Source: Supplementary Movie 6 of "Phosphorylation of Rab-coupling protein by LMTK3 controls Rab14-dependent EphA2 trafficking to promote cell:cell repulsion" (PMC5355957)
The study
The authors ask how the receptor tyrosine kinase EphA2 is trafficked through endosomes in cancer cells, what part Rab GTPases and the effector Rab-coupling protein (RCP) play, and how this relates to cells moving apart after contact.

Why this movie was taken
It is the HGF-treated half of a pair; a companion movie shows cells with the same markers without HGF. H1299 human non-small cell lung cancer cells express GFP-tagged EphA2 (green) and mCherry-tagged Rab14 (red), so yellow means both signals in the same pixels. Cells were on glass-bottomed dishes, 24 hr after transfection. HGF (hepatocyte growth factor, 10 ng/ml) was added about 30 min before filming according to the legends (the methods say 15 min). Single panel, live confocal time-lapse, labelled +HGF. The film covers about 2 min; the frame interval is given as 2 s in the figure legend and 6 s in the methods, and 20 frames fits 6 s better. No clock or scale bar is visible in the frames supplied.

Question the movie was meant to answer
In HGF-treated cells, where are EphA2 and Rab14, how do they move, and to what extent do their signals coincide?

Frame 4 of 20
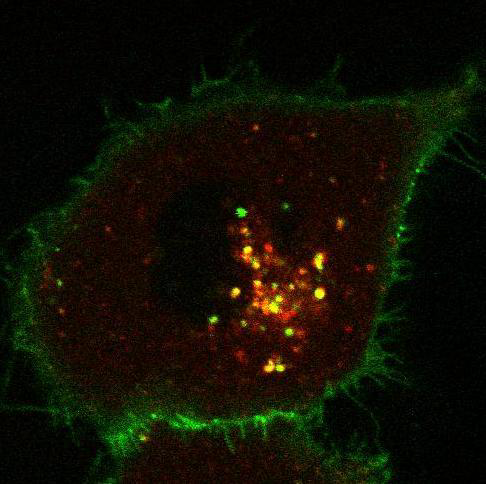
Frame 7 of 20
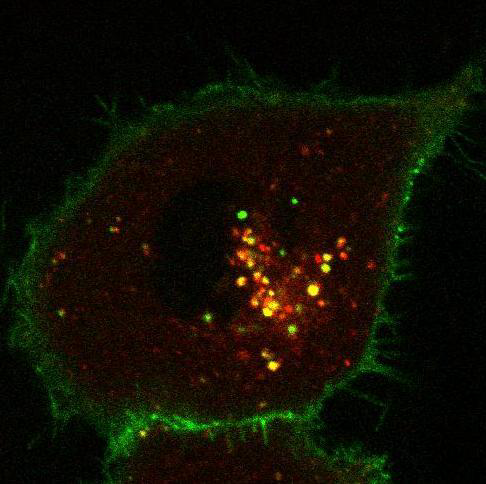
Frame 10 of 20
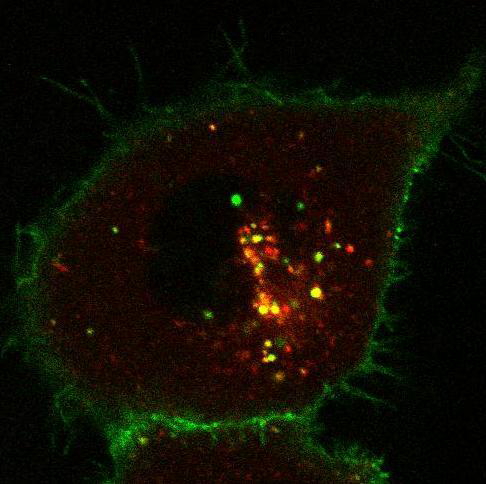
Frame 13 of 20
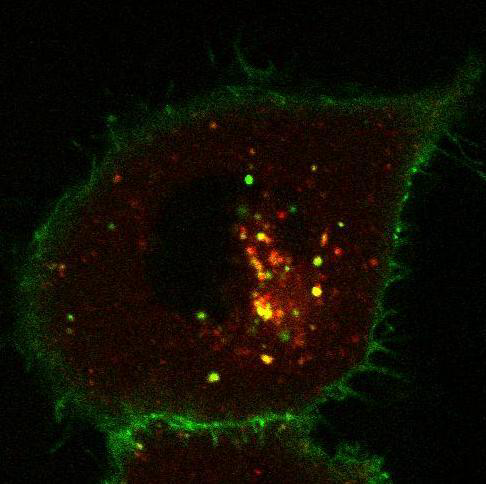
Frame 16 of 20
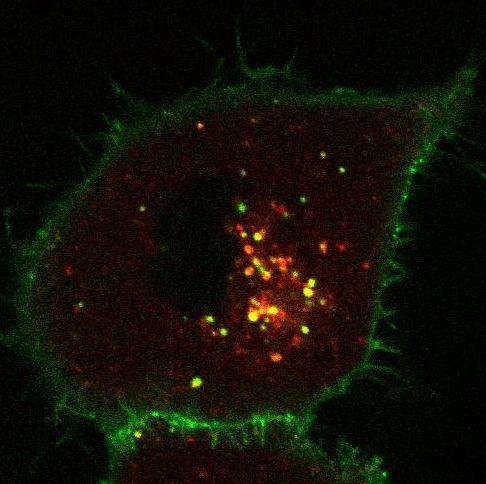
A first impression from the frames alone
Two EphA2-rich vesicles use the same pause site at the nuclear edge in turn. Seen: the bright Rab14-poor EphA2 vesicle creeps out of the cluster, pauses at one place on the nuclear edge in about frames 4-8, then moves on and is lost after frame 14. A second EphA2-rich vesicle fades in at almost the same place by frame 13. It stays close to it to frame 20 and becomes visibly Rab14-positive at the end. The notes treat these as two vesicles but do not say that they share a position. Inference: the nuclear edge may hold a fixed stopping point, such as a microtubule crossing, an ER or nuclear-envelope contact, or an anchored partner organelle, where EphA2 carriers wait or change identity. With only two vesicles, chance reuse of one track is possible.

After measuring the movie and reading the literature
Two vesicles near one spot beside the nucleus
In one cancer cell, two EphA2-carrying vesicles lingered one after the other about half a micrometre apart near the nucleus, but in so crowded an area that is within what chance would give, so this film gives no evidence of a fixed stopping point and is too small to rule one out.

The tests that would decide this, depth tracking and a microtubule or ER label, cannot be run on a single-plane two-colour film. The one available test, reuse of dwell sites compared with chance, came out without significant support.

What is seen is one pair of vesicles in one cell. A bright EphA2 vesicle poor in Rab14 (V1) leaves the tip of the juxtanuclear endosome cluster, slows in frames 4-8, moves on, slows again in 10-12 and vanishes after 14. A second (V2) fades in at frame 13 and stays to the end. Both are visible in 13-14, so they are two. Their registered mean positions are 5 px apart, half a spot width, and the place is empty of green in frames 9-12.

'The same pause site' is too strong. V2 is within 5 px of V1's dwell centre in 4 of 8 frames and over 7 px away in the other 4. It enters as a dim, diffuse disc, hence from another depth. The place is over 1 um outside a crude nuclear mask.

Is the coincidence surprising? In the endosome zone 39 of 41 longer tracks contain a dwell. Of 22 dwell sites that emptied for at least two frames, 7 were later used by a different vesicle, this one included, against 4.8 expected (p 0.17); other distances gave p 0.28-0.60, and a stricter spot threshold 4 against 3.1-3.5. For V1's site alone the chance of so near a later dwell is 0.08-0.41, depending on registration and scatter.

Several results go the other way. The test is weak here: planting 3 or 5 true reuses was detected in 18% or 35% of runs. Looser counts, which allow label swaps, gave p<=0.006. Movie 3 shows an excess (5 against about 1.7), weaker at the stricter threshold; Movie 5 shows none; Movie 4 had two eligible sites.

V2's red/green ratio climbs from about 0.4 to 0.7 in frames 18-20, but V1 dwelt there unchanged, so a place of identity change rests on one vesicle of two.

I found none of this in the paper: Fig. 3f crops out the site, and Figs 5b and 6b plot co-localisation only. The Peer Review File was unreadable. The nearest known work is repeated vesicle pausing at microtubule ends in axons (PMC7873188).

Verdict: a real near-coincidence, most likely crowding (inference, about 70%). A fixed stop is unsupported, not excluded.

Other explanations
(a) Shared track or corridor without a special stop (about 14%). FOR: V2's positions lie along V1's route between its two dwells. AGAINST: V2 enters from out of focus, not along that route; no track label.
(b) Fixed stopping site, such as a microtubule end or crossing, ER contact or anchored organelle (about 12%). FOR: means half a spot apart; V2 within 5 px in 4 of 8 frames; such stops exist in axons; excess in Movie 3; low power here. AGAINST: V2 over 7 px away in 4 of 8 frames; arrival depth differs; no significant excess in this movie, none in Movie 5.
(c) Stop linked to identity change (about 3%). FOR: 1 of 2 vesicles (V2) gains Rab14 signal there. AGAINST: the other (V1) stayed at R/G 0.25-0.34; V2 was coming into focus and red vesicles lie close by.
(d) One vesicle read as two, or drift (about 1%). AGAINST: both are visible together in f13-14; registration does not remove the pattern.

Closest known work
PMC7873188 (passages opened) is nearest: in C. elegans axons, positions where vesicles often pause are taken as microtubule ends, requiring at least 5 pauses and 10 traverses per site. Same: successive vesicles stopping at one place. Differs: axon, synaptic precursors, many events per site. Left as new here: only the cargo and location (EphA2 carriers beside an endosome cluster), from 1 pair, unproven.
PMC4930482 (passages opened): a relatively immobile perinuclear vesicle cloud held by ER-located RNF26, with Rab14 among the early-endosome markers. Differs: population retention, no shared stop.
PMC8316374 (passages opened): SNX19 tethers endolysosomes to the ER and lowers their motility. Differs: endolysosomes; no repeated sites in the passages read.
PMC3383995 (passages opened): transferrin passes through a Rab14 compartment after Rab5/Rab4 and before Rab11. Bears only on V2's Rab14 gain.
PMC12937800 (opened; only its reference list matched, citing Balint 2013 on microtubule intersections, not opened).
PMC5355957, the source: none.

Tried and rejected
Reuse test 1 (region included plasma membrane; 20 px scatter): 15 vs 7.1, p<0.001 here; 6 vs 2.5, p 0.03 (Movie 5); 5 vs 2.2, p 0.05 (Movie 4); 4 vs 0.9, p 0.006 (Movie 3). Rejected: membrane spots counted, and its tracker joined V1's and V2's dwells into one track.
Test 2 (endosome zone; site not required to empty): vacated 13 vs 5-8, p<=0.006 here; 6 vs 1.6-3.0, p 0.001-0.056 (Movie 5); not significant in Movies 3 and 4. A version with a 2-frame delay gave 15 vs 9-11, p 0.017-0.12 here. Rejected because label swaps between touching vesicles count as reuse.
Test 3 (site must empty): 7 vs 4.7-4.8 here. Its planted control was added on review: power 18-74% here, 63-100% in Movie 5, 75-77% in Movie 4 (only 2 eligible sites), 23-90% in Movie 3. Scattering also blurs real clustering, which tends to lower the expected count. P-values are uncorrected for the many settings tried. Movies 1-2 are migration films without vesicle markers and were not opened.

